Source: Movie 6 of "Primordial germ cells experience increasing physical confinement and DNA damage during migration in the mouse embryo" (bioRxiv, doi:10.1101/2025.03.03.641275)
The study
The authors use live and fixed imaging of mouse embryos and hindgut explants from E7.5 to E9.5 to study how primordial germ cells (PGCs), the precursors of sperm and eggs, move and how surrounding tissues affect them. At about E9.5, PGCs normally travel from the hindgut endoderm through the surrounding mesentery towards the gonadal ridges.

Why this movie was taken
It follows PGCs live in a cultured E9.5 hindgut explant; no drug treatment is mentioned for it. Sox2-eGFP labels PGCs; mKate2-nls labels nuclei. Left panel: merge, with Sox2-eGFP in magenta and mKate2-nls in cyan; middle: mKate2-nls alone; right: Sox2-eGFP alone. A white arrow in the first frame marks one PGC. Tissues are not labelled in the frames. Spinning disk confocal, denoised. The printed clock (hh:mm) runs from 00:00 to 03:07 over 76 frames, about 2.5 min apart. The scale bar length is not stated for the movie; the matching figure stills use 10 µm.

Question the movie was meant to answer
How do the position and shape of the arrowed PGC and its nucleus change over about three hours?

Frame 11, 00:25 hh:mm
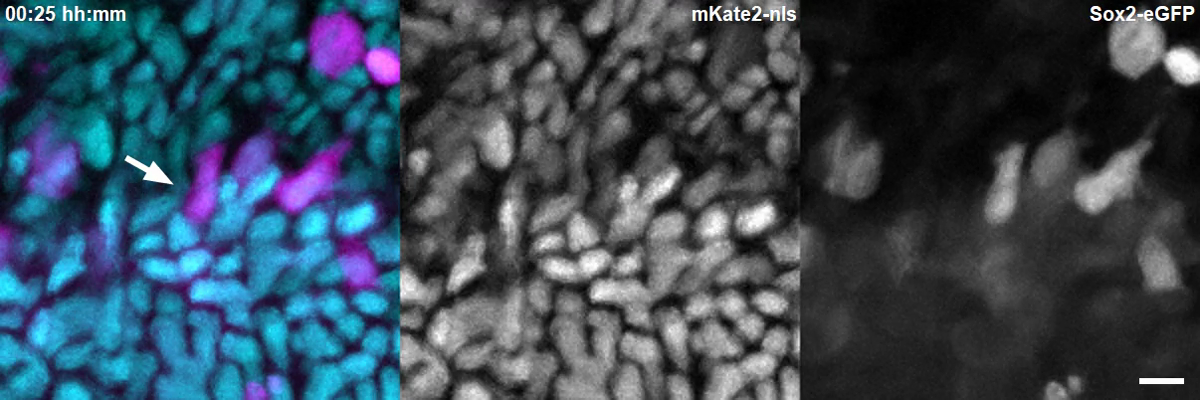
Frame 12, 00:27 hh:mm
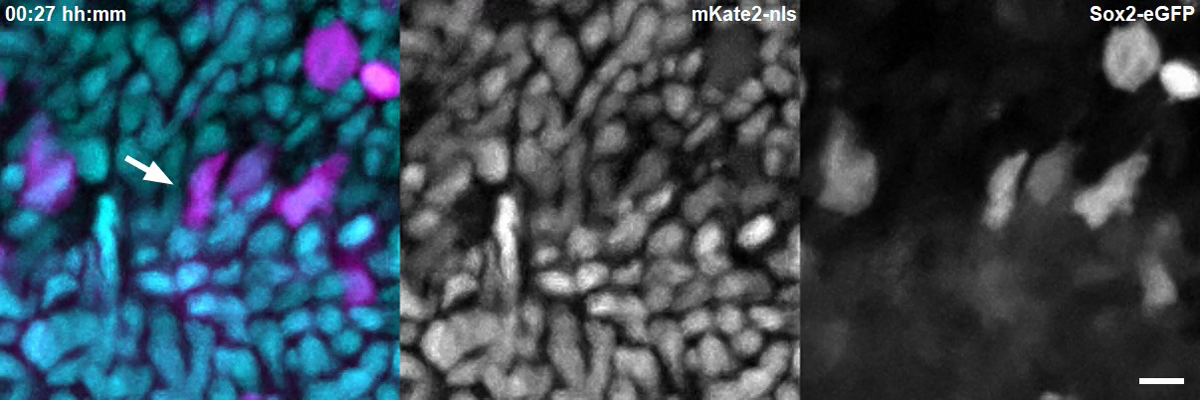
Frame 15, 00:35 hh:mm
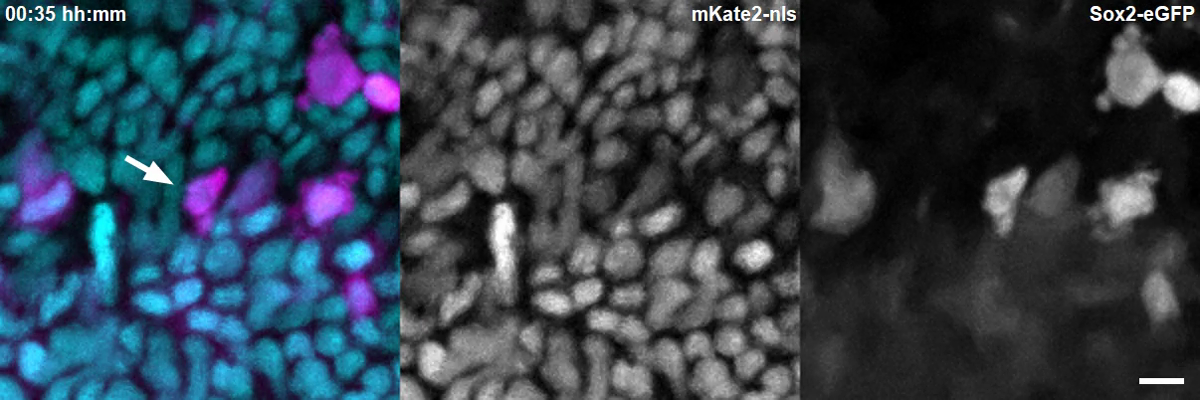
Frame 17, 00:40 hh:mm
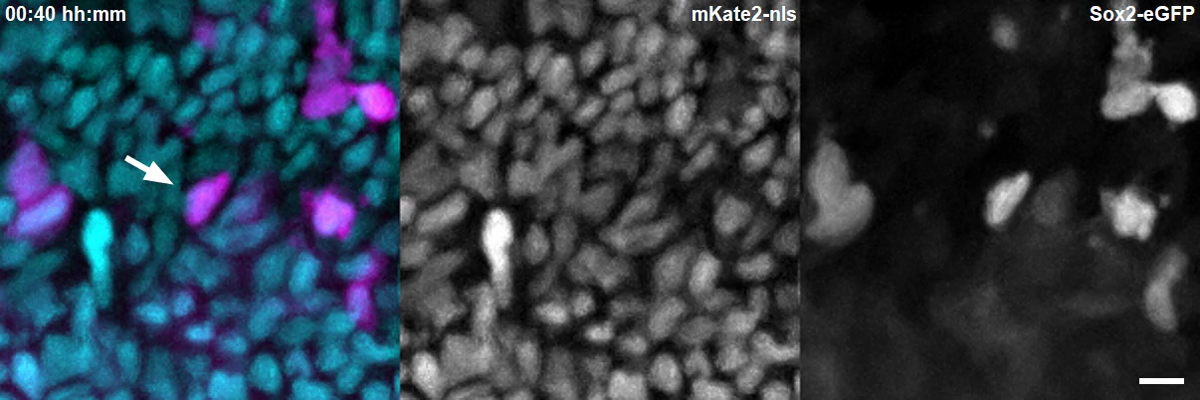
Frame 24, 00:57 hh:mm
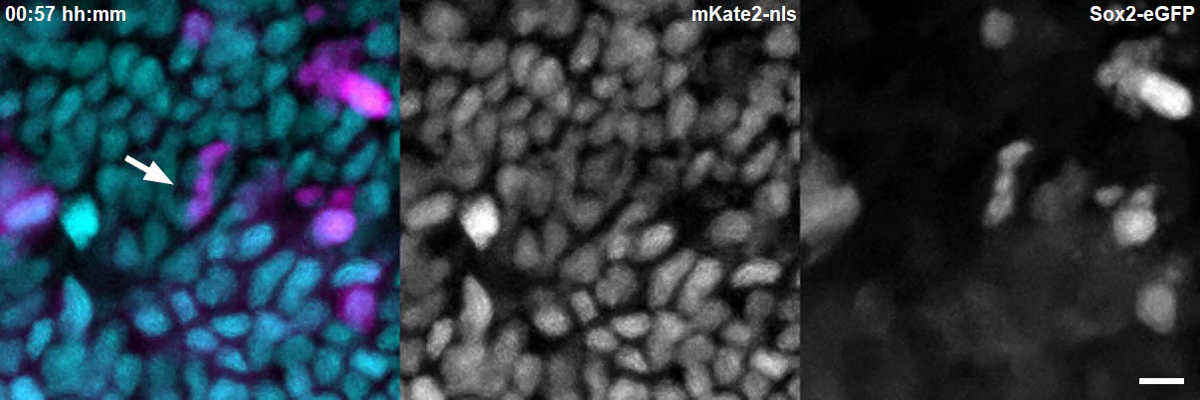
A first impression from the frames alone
PGC breaks up within about half an hour of an apparently successful exit from crowded tissue. Seen: the rear and faint nucleus move past the somatic nuclei by 00:40. The compact cell sends out a beaded, waisted extension (00:52-00:57) that forks (01:02) and separates into lobes (01:05-01:07). A much smaller two-lobed remnant is left by 01:32. Inference: passage through narrow gaps may injure the cell, with failure delayed until after the squeeze, so that leaving the gut becomes a survival bottleneck. Migration through confinement is known to cause nuclear rupture and DNA damage in other cells. One cell cannot separate this from programmed death of misplaced PGCs or from imaging stress.

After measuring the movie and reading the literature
Germ cell breaks apart after leaving the gut
One mouse germ cell moves out of the gut wall and falls to pieces within about half an hour, as the authors already report, but two neighbours start shedding pieces earlier and two germ cells in another movie leave unharmed, so the movie cannot show that squeezing killed it.

What cannot be tested comes first: these files hold no z-stack, death reporter, nuclear-envelope marker or light-dose control, so they cannot say why the cell broke up. The one available check, whether breakup goes with exit, came out mixed to negative: 1 of 3 apparent exits ended in fragmentation, and 1 of 3 clear breakups in Movie 6 followed an exit seen in the movie.

Primordial germ cells must leave the gut wall to reach the future gonads. The arrowed cell does so and then breaks up; this is real (n = 1). It is one elongated body at 00:22 (about 120 µm2), pulls in its tail, and becomes compact by 00:40 (77 µm2, solidity 0.95). A bead appears ahead of it at 00:50; it becomes a waisted chain, forks at 01:02 (solidity 0.66), and is in three pieces by 01:05. By 01:32 two lobes of about 24 µm2 remain. Plane or tissue jumps occur during the breakup and may hide pieces, but several separate pieces seen together are not a focus effect. The exit is relative: the crop roughly follows the cell while endoderm shifts about 14 µm and mesentery about 7 µm. The nucleus cannot be followed after 00:40, so nuclear rupture is not shown.

The authors already say this. The movie legend is "exiting the hindgut endoderm and immediately fragmenting", Fig 4d shows the stills, and the text makes the link to rupture of confined cells. They narrow the spaces with GM6001, count more fragmentation, and report more DNA damage in mesentery cells. The published version repeats it and calls such events rare. Apoptosis of misplaced mouse germ cells is long known.

The movie adds a caution. Two other germ cells in the same field shed blebs before the arrowed one: a neighbour still at the border from about 00:30, and a round cell already in the mesentery, in pieces by 00:50-01:00, which may have been dividing. This was judged by eye; the tracker missed it. In Movie 5, two germ cells exit and stay whole, while another fragments and germ-cell debris appears inside the endoderm. Shared stress or ordinary apoptosis could explain this; against a purely global cause, other germ cells in the field stay whole.

Judgement: fragmentation after exit is confirmed for one cell and is in the source paper. Confinement injury is possible (about 40%), resting on the authors' drug experiment rather than this movie. A survival bottleneck is not shown. Scoring many cells with a caspase reporter, before and after exit and at different light doses, would decide it.

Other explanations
1. Field-wide stress from imaging or explant culture (about 30%), untested. For: 3 PGCs start blebbing within about 20 min (f13 to f21); mKate field mean falls 114 to 65 over f1-f26, though tissue or plane change may explain that. Against: at least 2 PGCs in the field stay whole (bottom right, far right), and one later extends a protrusion; Movie 1 PGCs last 3 h; the published version reports rupture or other abnormalities at under 1%, in the mesentery at E9.5 and in extragonadal PGCs at E11.5.
2. Programmed apoptosis from lost survival signal or earlier DNA damage (about 25%), untested. For: blebbing into bodies; ectopic PGCs die by apoptosis when Steel factor falls. Against: that midline death is at E10.5 and this cell is on the normal route.
3. Death during mitosis: plausible for the round mesentery PGC only (dark GFP band, diffuse mKate, two lobes at f16-21), which weakens it as a counterexample to confinement. Unlikely for the arrowed cell.
4. Intact cell leaving the plane (about 5%): disfavoured by coexisting pieces and lasting shrinkage, but plane jumps at f24-25 and f30-31 mean it cannot be excluded.

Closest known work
Nearest: PMC12998503 (opened, passages), the published version of this study, with the same time lapse (Fig 4H, movie S6) and the same claim; it adds that rupture or other abnormalities are rare, under 1%. What is left over is only the uncommented timing of 2 neighbouring breakups. PMC12409985 (opened, passages): review saying PGCs rarely rupture suddenly after moving into or through the mesentery. PMC3188585 (opened, passages): mouse PGCs outside the Steel factor niche stop and die by apoptosis; same endpoint, different cause and stage. PMC13661264 (abstract only): confined zebrafish neural crest shows leakage without envelope rupture or increased DNA damage. PMC4091704 (abstract only): PGCs hypersensitive to replication-associated repair defects. PMC10427377 (abstract only): transiently confined cells usually do not die.

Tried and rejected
The first tracker lost the arrowed cell and was discarded; a simpler threshold tracker worked. The multi-cell tracker merged the two upper-right PGCs and swapped identities, and its solidity missed the right neighbour's visible blebs at f13-20 (0.86-0.94), falling only at f25 (0.73). Breakup of those two cells therefore rests on frame-by-frame viewing, not on that metric. GFP edge detection for the endoderm border was too noisy. Some GM6001 breakups in Movie 7 might be divisions (dark band, then two bodies); not pursued.

